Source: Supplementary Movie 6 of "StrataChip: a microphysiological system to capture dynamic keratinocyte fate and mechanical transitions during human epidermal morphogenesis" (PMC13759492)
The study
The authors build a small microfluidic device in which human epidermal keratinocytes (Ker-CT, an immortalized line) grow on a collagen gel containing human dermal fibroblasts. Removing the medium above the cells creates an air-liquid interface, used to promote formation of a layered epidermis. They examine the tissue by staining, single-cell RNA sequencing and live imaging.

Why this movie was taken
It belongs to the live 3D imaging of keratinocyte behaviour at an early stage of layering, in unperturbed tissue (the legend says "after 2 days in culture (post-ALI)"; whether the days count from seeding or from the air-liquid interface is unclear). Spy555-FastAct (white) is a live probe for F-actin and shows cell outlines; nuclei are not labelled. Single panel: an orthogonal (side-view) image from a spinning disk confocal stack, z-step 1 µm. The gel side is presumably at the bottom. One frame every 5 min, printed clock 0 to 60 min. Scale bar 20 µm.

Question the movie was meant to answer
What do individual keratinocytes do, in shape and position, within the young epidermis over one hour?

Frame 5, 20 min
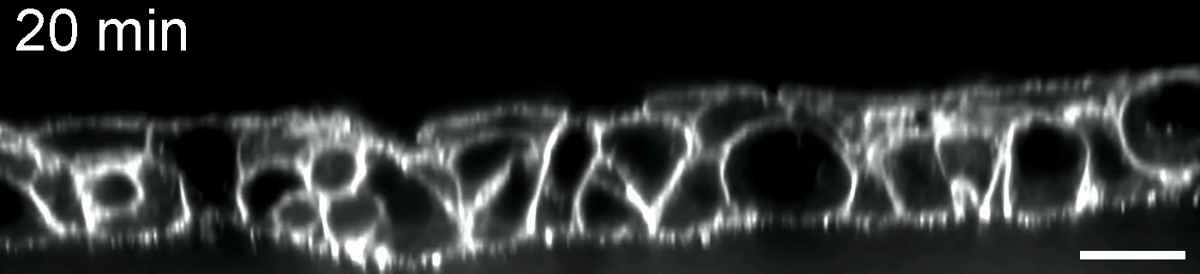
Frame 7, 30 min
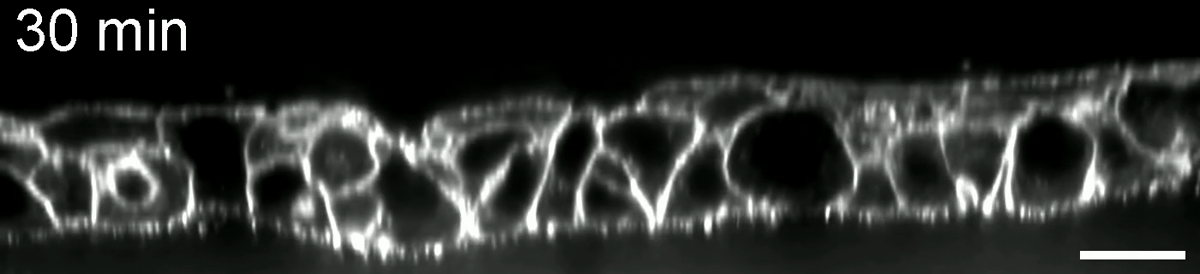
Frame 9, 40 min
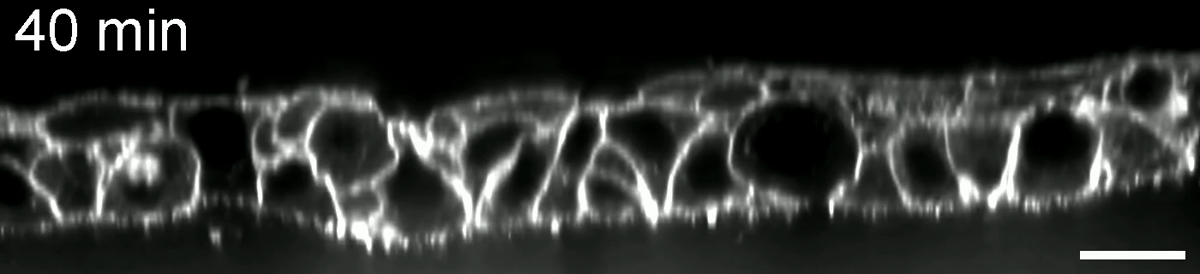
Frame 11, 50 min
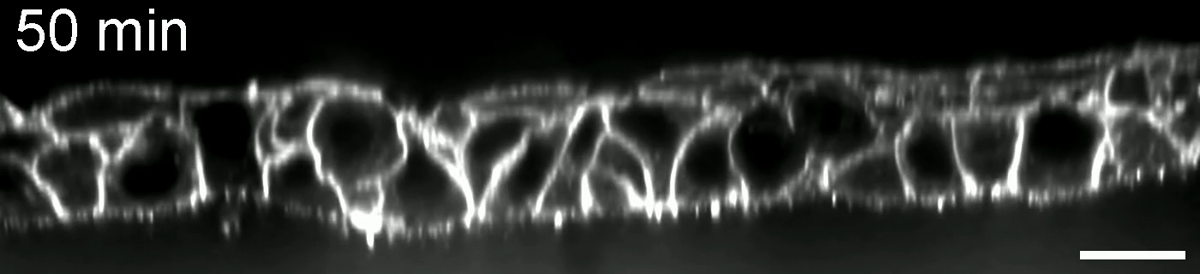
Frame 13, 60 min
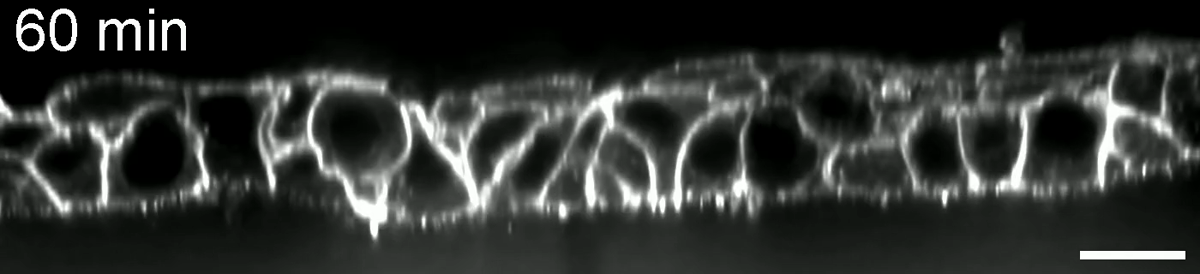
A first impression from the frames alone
A neighbouring basal cell wedges into the division site and ends up beneath the upper daughter. Seen: at 40 min the neighbour is a fairly tall profile beside the round cell. At 45 min an actin-rich tip of this neighbour indents the underside of the cleaving cell. By 50-60 min the neighbour is a low cell about 15 µm wide lying under the upper daughter. Inference: the neighbour may help remove the daughter's foothold and stop it returning, making suprabasal placement partly a decision of the neighbour. Neighbour membranes are known to be drawn into furrows in other epithelia, so it could also be pulled in passively.

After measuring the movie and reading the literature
Neighbour fills space under rising daughter skin cell
In the one slanted division filmed, the neighbouring basal skin cell, which already undercut the rounded mother by about 3-5 µm before the furrow appeared, broadened into the space beneath the upper daughter; whether it helped lift that daughter is untested.

The tests that would show cause cannot be run here. There is one division, one section, 5 min between frames, no perturbation, and the neighbour is not reconstructed in 3D. Whether the neighbour helps lift or hold up the daughter is untested.

The first reader saw a tall basal neighbour push an actin-rich tip under a dividing keratinocyte and end as a low cell beneath the upper daughter. The end state is real in 1 of 1 division. The path differs. At 40 min the neighbour is a trapezoid about 11 µm high, narrow at the top and broad at the gel; at 60 min it is a rectangle about 10 µm high. It does not collapse. It widens from 7 to 15 µm at 6 µm above the gel, nearly all toward the daughter, and its profile grows from 91 to 128 µm², while two distant control cells change by 2-3%.

Before any furrow, at 40 min, the neighbour already undercuts the round mother by about 3-5 µm in this section. This meets the first reader's own refutation only in part, because that asked for a 3D outline. At 45 min the daughter side has risen bodily with a slanted underside in the authors' 3D surface.

Several measurements go against a merely static neighbour. Its raised left edge advances about 4 µm from 40 to 60 min after drift correction, and passes by about 2 µm a basal punctum that stays fixed within 0.4 µm. The punctum may have been the mother's own contact at first. The neighbour's area had varied from 82 to 96 µm² before cleavage. Basal actin falls under part of the mother at 20-35 min, but that zone later lies below the notch and lower daughter and recovers, so it does not show that the upper daughter let go first. The bright tip at 45 min cannot be assigned to a cell: the upper daughter has a pointed toe there in the authors' surface at 55-60 min.

The best reading, at about 60%, is that the oblique division lifts one daughter and the neighbour fills the space, as a low profile does beneath one delaminating cell without division. Active wedging, furrow pulling and a section effect remain open.

The paper reports the division and suprabasal daughter and, in the passages read, not the neighbour; Fig. 4b could not be viewed. In intestinal organoids neighbours are known to come between sisters, with one displaced upward. What is left is one measured example in human stratifying epidermis. Counting undercut against daughter fate in many divisions would be the next step.

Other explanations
(a) Active wedge by the neighbour: about 15%. For: bright edge, 4 µm advance of the raised edge, area gain continuing to 60 min. Against: overhang precedes cleavage; no height loss; no sign of lift starting after the advance, though order is unresolved. (b) Pulled in by the basal furrow or midbody: about 10%. For: lower notch and blob at 45 min, edge moving toward the notch. Against: much of the gain lies under the daughter away from the notch and continues to 60 min. (c) Section effect, a wider part of the neighbour or another cell entering the plane: about 15%. For: single section, neighbours not reconstructed, area already varying by 14 µm² before cleavage. Against: continuous outline; two control cells nearly unchanged; Movie 7 shows the daughter lifted in 3D. Not exclusive of any of these: the bright edge may be the upper daughter's own retracting foot; in Movie 7 at 55-60 min it has a pointed downward toe.

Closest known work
Nearest opened: PMC5702049 (passages), mouse intestinal organoids: about 30% of sister pairs are separated after mitosis by a neighbouring cell, mainly with movement of interphase neighbours (72.8% of separations), and one sister is displaced upward. Same: a neighbour takes basal space next to a daughter that ends higher. Differs: monolayer with apical rounding and later reinsertion. Left as new: only a measured single example in stratifying human epidermis, with the overhang before cleavage. PMC12324399 (opened, passages), vertex model and organoids: mitotic cell leaves the basal plane, neighbours meet below it, daughters reinsert and drive neighbour exchange. Differs: both daughters normally reinsert. PMC6959978 (opened, passages), mouse epidermis: the apical daughter of an oblique division turns planar if it keeps a basal endfoot and stacks above if it loses it. Differs: account rests on the daughter's contact; no neighbour wedge in passages read. PMC6562445 (opened, passages): 'midwife' neighbours in Dictyostelium cross the furrow, attributed to the divider's cortical flow. PMC8163813 (opened, passages): almost half of upper daughters of perpendicular divisions are reincorporated beside basal neighbours. PMC6592681 (opened, passages): packing biases division orientation. PMC7810754 (abstract only): basal lamellipodia of neighbours help seal apoptotic extrusion sites.

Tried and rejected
Automatic gel-line detection failed in several frames, replaced by guided per-frame peaks; the a check kymograph is misplaced at 35-45 min. The lowest left corner of the watershed lies right of the visible tip, so basal width was not taken from it. Outlines of the dividing cell leak upward at 40-45 min and were not used. My earlier reading that basal actin falls beneath the future upper daughter was dropped: the window lies below the later notch and lower daughter. My earlier argument that a fixed punctum excludes an advance was also dropped: it may first be the mother's contact, and the raised edge passes it. Frame-wide brightening (mean 30 to 49) limits comparison of intensities over time.

